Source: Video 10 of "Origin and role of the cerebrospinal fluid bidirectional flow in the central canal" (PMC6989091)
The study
The authors inject fluorescent tracers into the brain ventricles of living zebrafish embryos about 30 h after fertilization, film how the CSF moves in the ventricles and the central canal of the spinal cord, and compare it with cilia measurements and flow models.

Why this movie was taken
It is part of the description of the fluid-filled spaces between the brain ventricles and the central canal. One 30 hpf embryo is shown; its genotype is not given in the caption. The 20 nm fluorescent beads in the CSF appear dark on grey (contrast looks inverted). Spinning disk microscopy, 10 images per second, clock from 0.0 to 29.9 s. Side view: rostral left, caudal right, dorsal up, ventral down. Labels: DV/MV, diencephalic/mesencephalic ventricle; RV, rhombencephalic ventricle. By the colour code of the paper's figure, the red arrow should mark the ventral opening of the DV/MV lumen and the green arrows the narrow ventral opening of the RV lumen. Embryos were usually paralysed with alpha-bungarotoxin; not stated for this movie. Scale bar 15 µm.

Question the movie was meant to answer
How, if at all, do beads move in the ventricles and in the narrow ventral passage?

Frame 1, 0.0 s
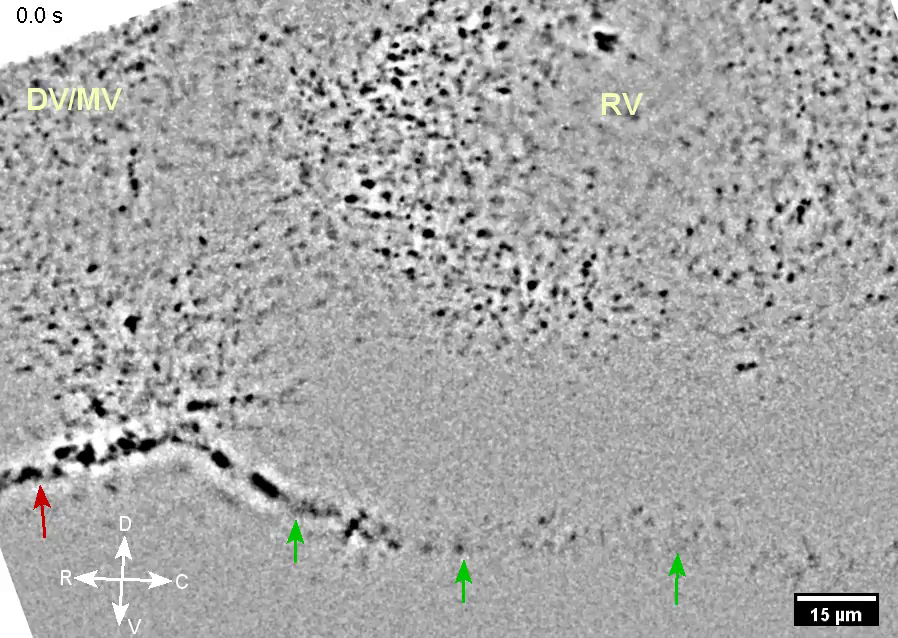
The brain ventricles of this embryo are a connected set of CSF-filled cavities lined by neuroepithelium, and a narrow ventral lumen links them toward the central canal of the spinal cord. The beads have no propulsion of their own, so their displacement will report what the fluid does: random jiggling from Brownian motion, back-and-forth shifts from heartbeat or body movement, or steady transport by motile cilia. In other zebrafish embryos, CSF movement between ventricles depends partly on the heartbeat, and one study found ventricular cilia still immotile at 27 hpf while some spinal canal cilia already beat [PMC4915066]. Flow in the central canal is bidirectional, caudal on the ventral side and rostral on the dorsal side [PMC6143598].

At the start, tracer has reached both the DV/MV and the RV, where beads are scattered as separate spots. Single 20 nm beads lie far below optical resolution, so the larger dark spots are probably clusters. Beads also line the ventral DV/MV opening and continue into the narrow RV opening as a thin file that becomes sparser caudally, showing that tracer can enter this passage. Between the file and the broad RV cavity lies a nearly bead-free zone, probably neuroepithelium or closely apposed walls in this plane. The dense rostral clusters may be confined in the passage or stuck to its wall; one frame cannot separate these, nor show any flow.

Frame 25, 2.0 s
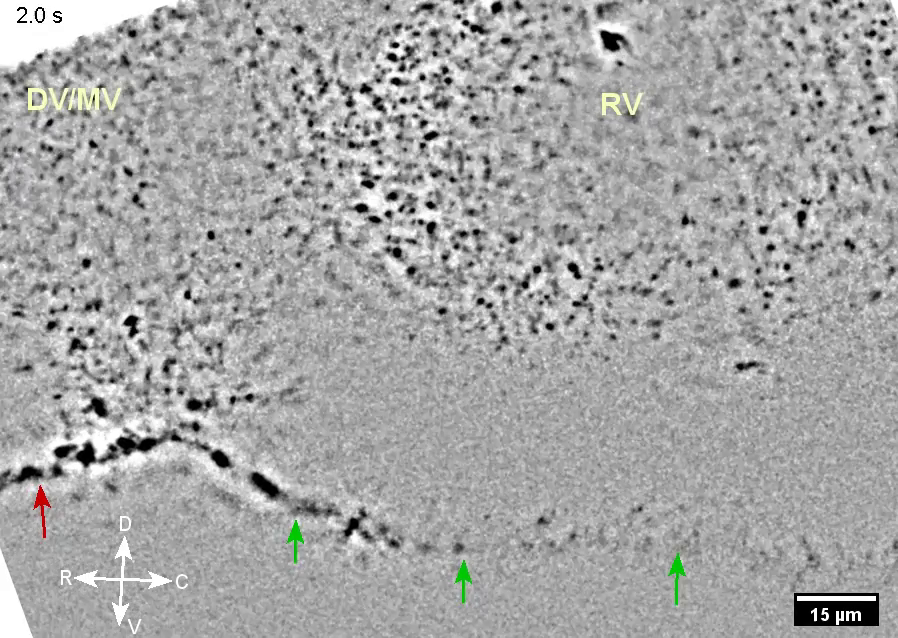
CSF in the RV is being pushed back and forth more than carried in one direction. Near the rostral RV margin, a bead slides about 2-3 µm and returns repeatedly, while its immediate neighbour stays fixed and is probably stuck to the wall. The caudal turns come at 0.7, 1.3 and 2.0 s, and beads across the RV and much of the DV/MV shift in the same phase, which Brownian motion would not produce. A pulse shared by both ventricles at about 1.5 per second is probably the heartbeat, although no heart is visible. No net stream between DV/MV and RV is evident.

In the ventral passage, the large clusters from the DV/MV opening into the rostral RV opening keep their positions and shapes, which favours adhesion or wedging, so they are poor reporters of flow. Fainter beads further caudally do move, and in two directions. Ventral ones run caudally between the middle and caudal arrows at about 20 µm/s, while a dorsal one near the caudal arrow travels almost 10 µm rostrally in 1.8 s. Fluid here is therefore transported, not merely pulsed. In the central canal, the same ventral-caudal and dorsal-rostral pattern is known [PMC6143598], so ventral cilia are a plausible source.

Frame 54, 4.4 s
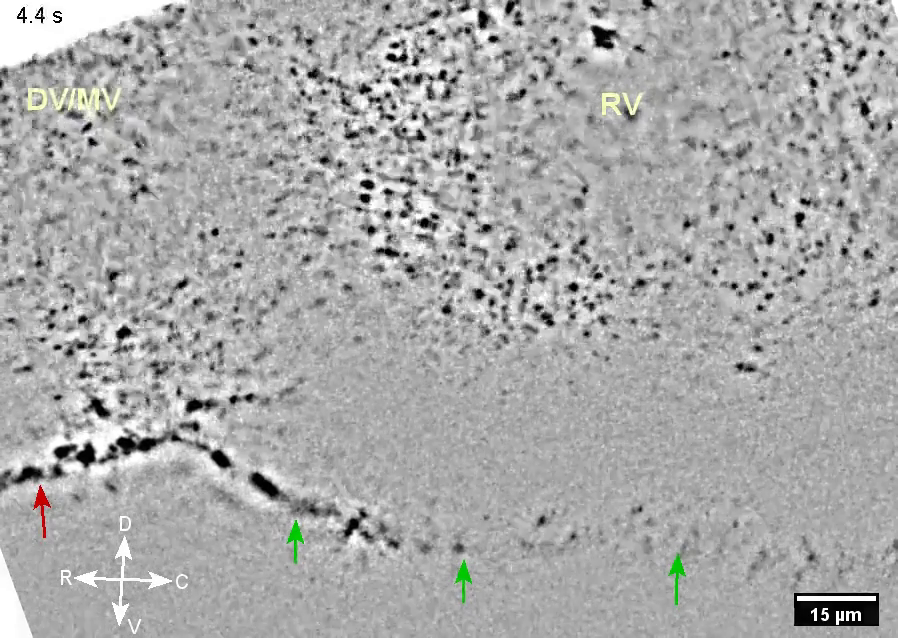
CSF in the RV continues to push beads back and forth, now with slow displacement superimposed. The mobile bead beside its stuck neighbour shuttles rostrally and back again, but ends about 2 µm dorsal to its earlier position, so the cycles do not return it exactly. Over the last second or so, the large aggregate high in the RV creeps about 1.5 µm rostrally, turning or changing outline as it goes, while a DV/MV cluster shifts about 2 µm rostroventrally. Because nearby fixed clusters stay put, whole-tissue movement is an unlikely cause. Weak local currents or imperfectly reversed pulses could produce this drift; Brownian motion probably contributes little for such large particles. These short paths do not establish circulation.

At the ventral RV margin, a small bead group rearranges within a few micrometres, as if confined in a pocket. In the ventral passage the entrance clusters remain fixed, but faint beads beyond them keep running caudally between the middle and caudal arrows, at roughly 20 µm/s and without turning back. The caudal stream is thus persistent, and the stuck clusters simply do not report it.

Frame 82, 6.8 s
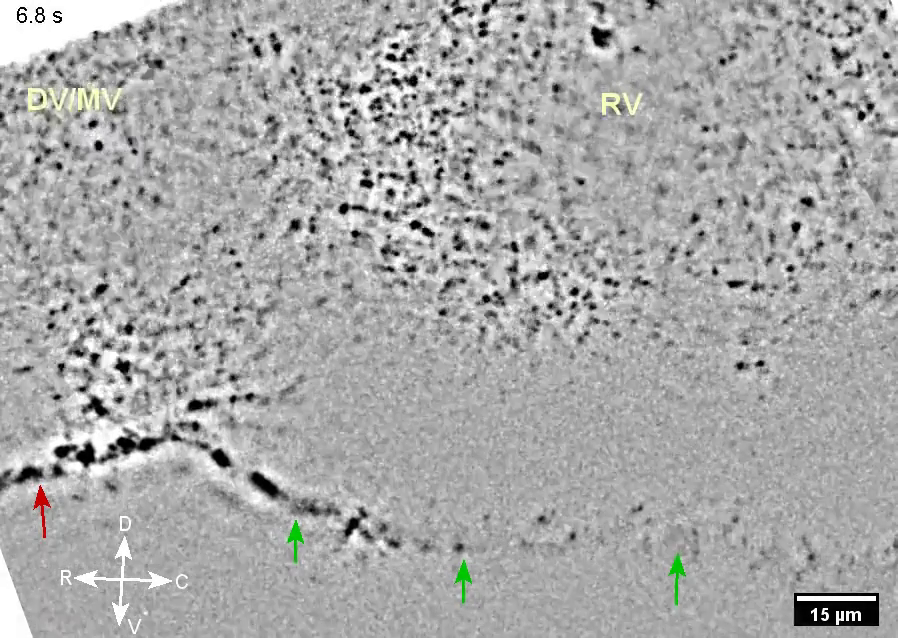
CSF in the RV is still sloshing along the rostrocaudal axis, at an unchanged rhythm, and its pulses do not retrace the same path. The mobile bead beside its stuck neighbour makes strokes of about 3 µm, with caudal turns at 4.5, 5.1, 5.8 and 6.4 s, while a large bead nearby hardly pulses and instead slips under 2 µm rostrally. This fits a shared but spatially uneven pulse, probably cardiac. The mobile bead has also moved ventrally about 2 µm, so the earlier dorsal drift was not sustained, and the large aggregate high in the RV has stopped creeping.

Fluid in the DV/MV carries particles more steadily: one large cluster advances about 7 µm toward the ventral opening without visible reversal. Local ciliary or pulse-driven flow could do this; one cluster cannot distinguish them.

The clusters at the entrance of the passage and several persistent specks further caudally remain fixed. Between the middle and caudal arrows only faint caudal streaks appear, so few beads report the stream at present. Just caudal to the caudal arrow, a dorsal bead slides caudally and ventrally at about 3 µm/s, much slower than the ventral stream, as if turning in a local eddy.

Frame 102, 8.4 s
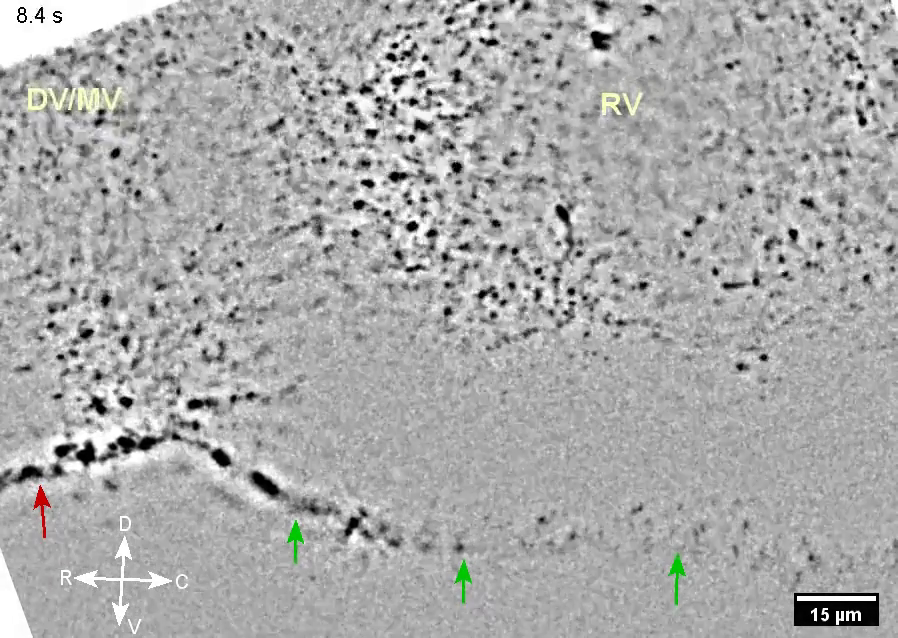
CSF in the RV keeps oscillating, and its beads still pair strong back-and-forth motion with little net transport. The mobile bead jumps about 2-3 µm caudally, returns most of the way by 7.3 s, then repeats this shuttle, ending about 3 µm caudal to its start. Its stuck neighbour and a large cluster just ventral to it barely move, so the fluid, not the whole tissue, is being displaced. An elongated particle near the caudal edge of the dense group appears at 7.8 s, is gone at 8.2 s and reappears in almost the same place by 8.4 s. It is probably carried through the focal plane, so the pulse may also have a left-right component.

In the DV/MV, the large cluster followed earlier continues about 6 µm further ventrally and stands just above the opening, so sustained descent there is now well supported.

In the passage, the entrance clusters and the persistent specks further caudally remain fixed. Few mobile beads cross its narrow middle part in these 1.6 s, but just beyond the caudal arrow a ventral bead moves several micrometres caudally after 7.7 s, so the passage fluid has not come to rest.

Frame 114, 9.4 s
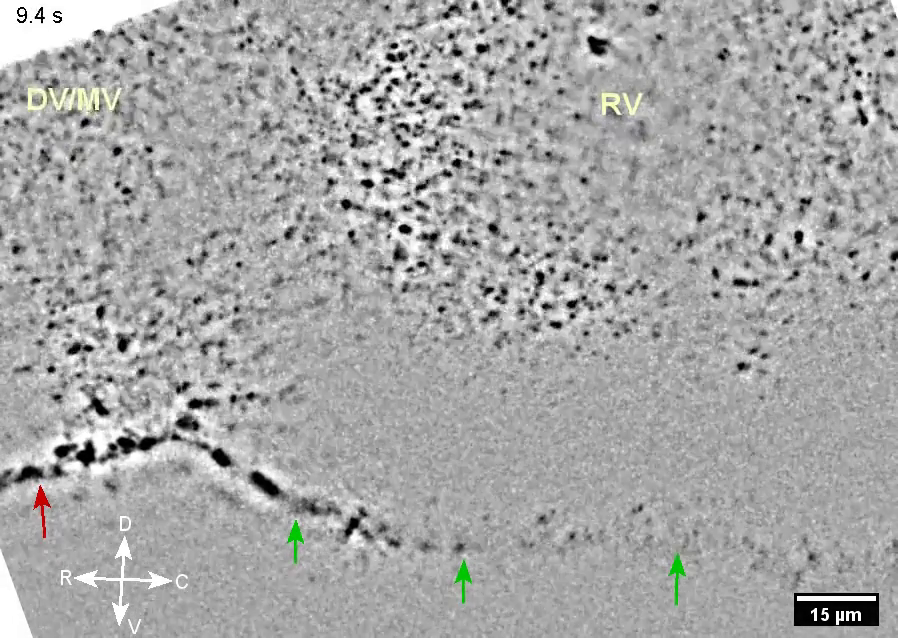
CSF at the floor of the DV/MV now carries material quickly toward the narrow passage. The large cluster just above the ventral opening sinks the last few micrometres, then is swept caudally along the floor from 9.0 s and reaches the bend where the passage begins, about 11-12 µm away, by 9.4 s. At more than 20 µm/s this is far too fast for diffusion, and a neighbouring cluster hardly shifts, so a strong local current runs along the floor. Ventral cilia could drive it, perhaps helped by the pulse; neither source is visible.

In the RV, the mobile bead completes a rostral-caudal-rostral shuttle of about 2 µm per stroke beside its stuck neighbour, ending some 2.5 µm rostral to its start, with the same rhythm of about 0.65 s, compatible with an embryonic heartbeat. A large bead ventral to it moves less, so the pulse remains spatially uneven.

The clusters inside the passage stay fixed. Around the caudal arrow, however, mobile beads part: a dorsal one travels about 8 µm rostrally while ventral ones move caudally at about 10 µm/s. Opposite flow across so narrow a lumen cannot come from a pulse that pushes all the fluid one way.

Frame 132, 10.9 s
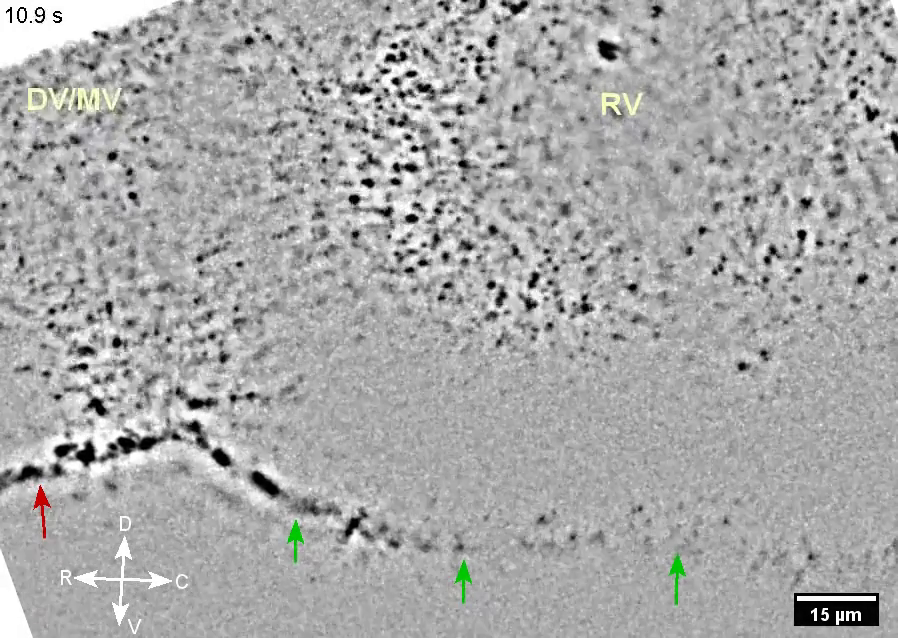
CSF at the bend where the passage begins turns in a small eddy. The cluster that arrived at 9.4 s does not simply linger: it first reaches about 5 µm further caudally by 9.6 s, returns rostrally on the dorsal side, descends and moves caudally again, looping within a space of several micrometres. It therefore ends close to where it started while never standing still. Rotation, rather than a back-and-forth stroke, suggests local shear from a driven wall layer, plausibly ventral cilia, with the bend geometry helping to trap the cluster.

In the RV, the pulse continues. The mobile bead makes caudal excursions at about 9.7, 10.3 and 11.0 s beside its stuck neighbour and creeps about 1 µm dorsally. The large bead just ventral to it rises about 2 µm, mostly before 10.2 s, while the large aggregate high in the RV moves nearly 2 µm caudally with little reversal. These paths fit weak local currents left by asymmetric pulses; no return path is visible.

Further along the passage, a faint bead moves steadily caudally past the middle arrow, covering more than 12 µm in about a second. The entrance clusters stay fixed, so adhesion there hides continuing transport beyond.

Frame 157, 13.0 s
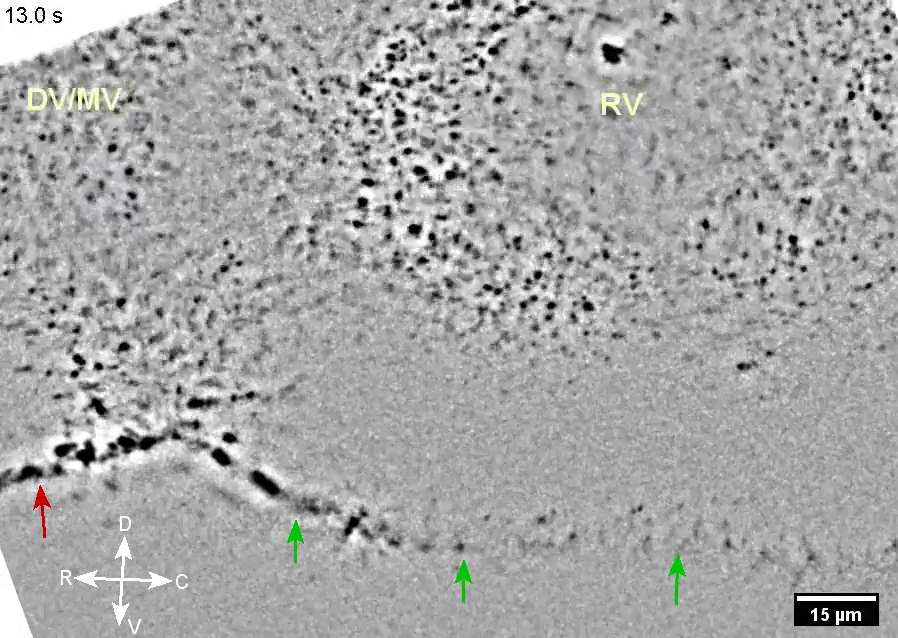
CSF at the bend keeps rotating, so the cluster there is held in a vortex. It circles about twice, moving caudoventrally, then dorsally, then rostrally along the dorsal side, on a loop about 6 µm long and 5 µm high that takes roughly 1 s per turn. The beads in the RV pulse every 0.65 s, so this rotation is not the cardiac stroke. Caudal motion ventrally and rostral return dorsally is what a ciliated floor would produce, and the eddy can hold large particles back at the passage entrance.

In the RV, the mobile bead continues its 2-3 µm shuttle beside its stuck neighbour, with caudal turns near 11.6, 12.3 and 12.9 s. The large bead ventral to it sinks about 2 µm, cancelling its earlier rise, which weakens the case for a steady vortex in the RV itself.

Clusters deeper in the passage stay fixed, but free beads pass through. One bead crosses most of the stretch between the middle and caudal arrows by 11.5 s at about 20 µm/s, and beads continue past the caudal arrow more slowly, at about 8-10 µm/s. The slowing may mark a wider lumen. This is clear net caudal transport toward the central canal.

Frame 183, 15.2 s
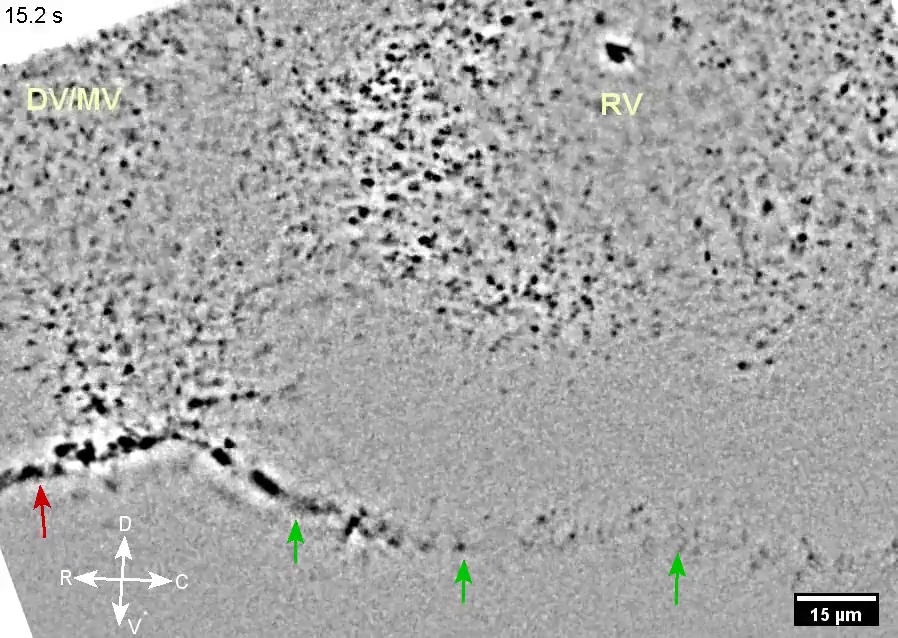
CSF at the bend completes about two more turns of its eddy, and the trapped cluster stays on it until about 15 s. It then swings lower than before, close to a fixed cluster, and by 15.2 s is only about 1 µm ventral to where the interval began. Sustained rotation over several seconds fits a continuous local drive, probably ciliary, better than single strokes.

CSF along the rostral RV margin carries beads slowly ventrally while the pulse continues. The mobile bead reaches rostral extremes at 13.3, 13.9 and 14.5 s and caudal ones at 14.2 and 14.8 s, with strokes of about 2-2.5 µm, while the stuck neighbour holds still. Between cycles the mobile bead sinks nearly 2 µm, mostly by 13.8 s. The large bead ventral to it also moves about 2 µm ventrally and 2 µm caudally, with little reversal. A shared direction favours a weak local current, though no closed path is visible.

The fixed clusters inside the passage do not move, but beads stream past the stationary specks. One crosses the stretch between the middle and caudal arrows in under 2 s, and another moves about 6 µm caudally just beyond the caudal arrow by 13.8 s.

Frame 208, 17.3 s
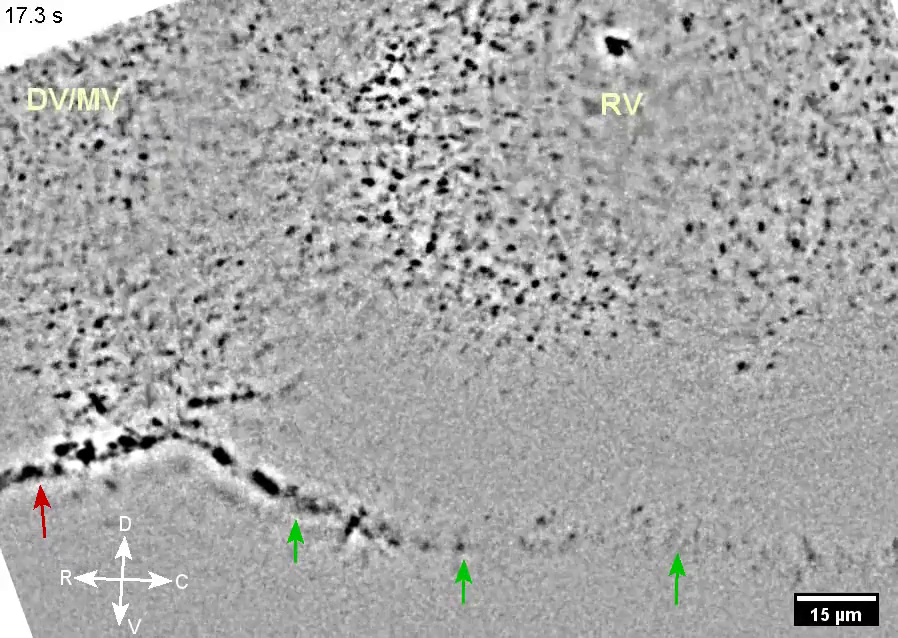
CSF at the bend releases the trapped cluster into the narrow passage. The cluster leaves its loop near 15.2 s, slides caudoventrally beside the first fixed cluster by 15.7 s, is hard to see while it crosses the next fixed one, and reappears among the fixed clusters of the passage at 16.3 s. It reaches about 17 µm caudal of its start by 16.6 s, then slips back some 4 µm by 17.3 s. The brief loss leaves a little doubt about identity, but position and timing fit one particle. Entry by steps with partial return suggests that local eddies or the pulse modulate a net caudal drive.

CSF along the rostral RV margin adds a net caudal displacement to its pulse. The mobile bead turns caudally at about 15.4, 16.1, 16.7 and 17.4 s, so the rhythm of about 0.65 s is unchanged, and it ends about 4 µm caudal and 1 µm ventral to its start because caudal strokes exceed the returns. The large bead ventral to it has little net caudal movement, so this current is local.

Near the caudal arrow, ventral beads move caudally while a dorsal one moves rostrally at about 6 µm/s, so the two-way flow persists.

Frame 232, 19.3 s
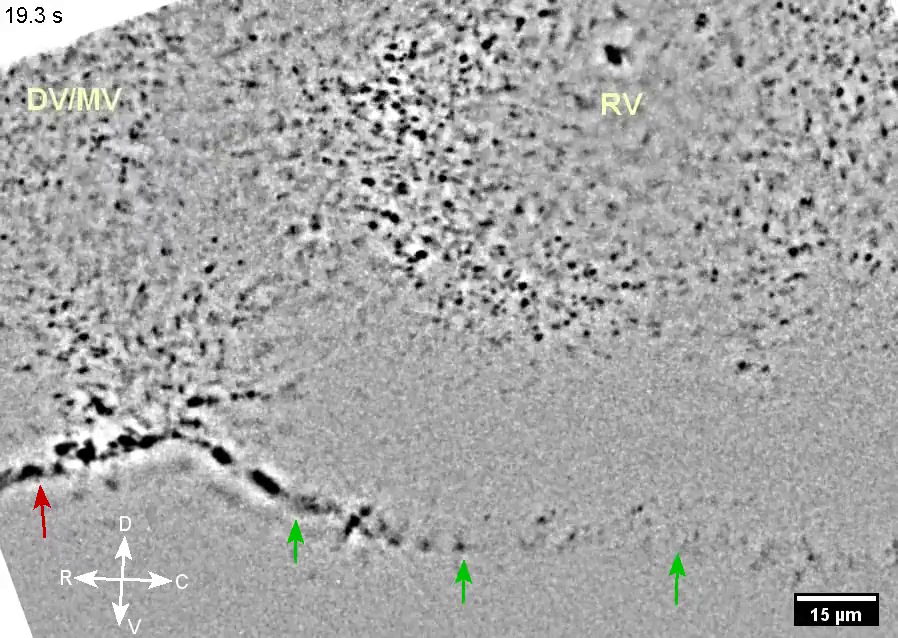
CSF in the rostral part of the passage carries the large cluster onward, about 15 µm further caudally in 2 s. The cluster does not glide evenly: it moves in short hops with pauses and ventral or dorsal swings of a few micrometres, passing the fixed clusters, which do not stir. Net caudal advance with swings fits flow past a ciliated or uneven wall, with temporary trapping, better than a free pulse that would carry it back as far as forward.

Near the caudal end of the passage, beads beyond the caudal arrow move rostrally at about 4 µm/s, one of them covering about 7 µm. This opposes the cluster's direction and agrees with a slower return stream away from the ventral wall.

CSF along the rostral RV margin keeps pulsing. The mobile bead reaches caudal turns near 18.0, 18.7 and 19.4 s, with strokes of about 1-2 µm beside its stuck neighbour, and its net caudal drift has almost stopped. The high aggregate sinks 1-2 µm, and a large bead near the ventral end of the dense group shifts about 2 µm rostrally. Fixed clusters stay still, so these are local fluid displacements, which look like wandering drift rather than a stable vortex.

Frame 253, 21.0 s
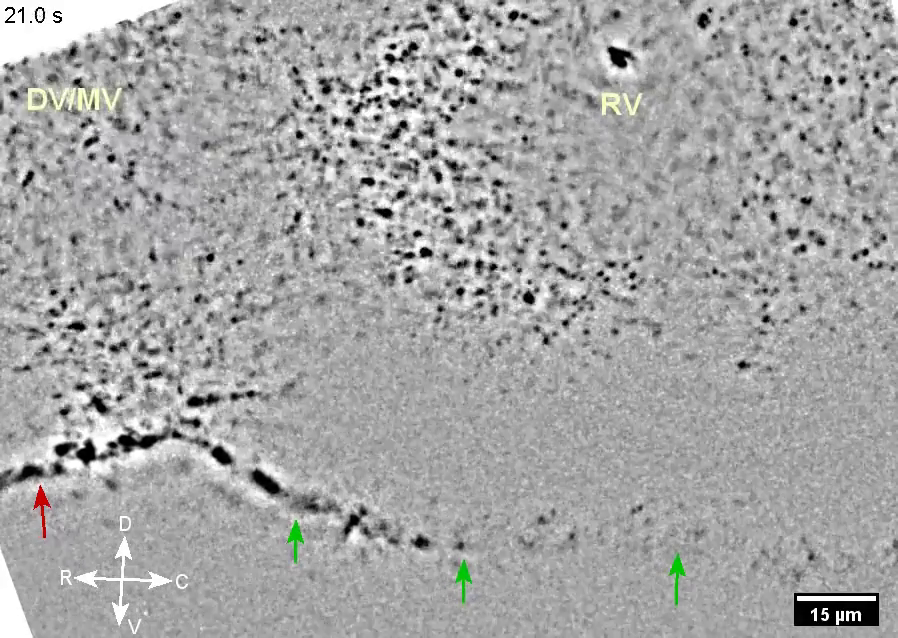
CSF in the passage carries the mobile cluster past the last of the fixed entrance clusters. The cluster is held beside them until about 19.8 s, swinging a few micrometres ventrally, then jumps nearly 5 µm caudally between 20.0 and 20.2 s. After pausing, it shifts about 3 µm caudoventrally by 20.8 s, ending some 10 µm caudal of its start. Because it can be followed from frame to frame, refocusing of a fixed speck is not the explanation. Alternating holds and fast steps suggest brief wall contact or trapping in small eddies within a caudal stream. Fainter beads ahead of it continue caudally, and a dorsal one near the caudal arrow moves about 5 µm rostrally.

CSF in the RV keeps oscillating, with slow, unequal local drift left over from the pulses. The large bead near the ventral end of the dense group sinks about 2 µm, mostly by 20.4 s and with almost no reversal. The mobile bead at the rostral margin, now beside another stuck spot, still turns caudally near 20.0 and 20.7 s, so the probable cardiac rhythm continues. The high aggregate ends about 1 µm caudal of its start. Such divergent paths form no closed circuit.

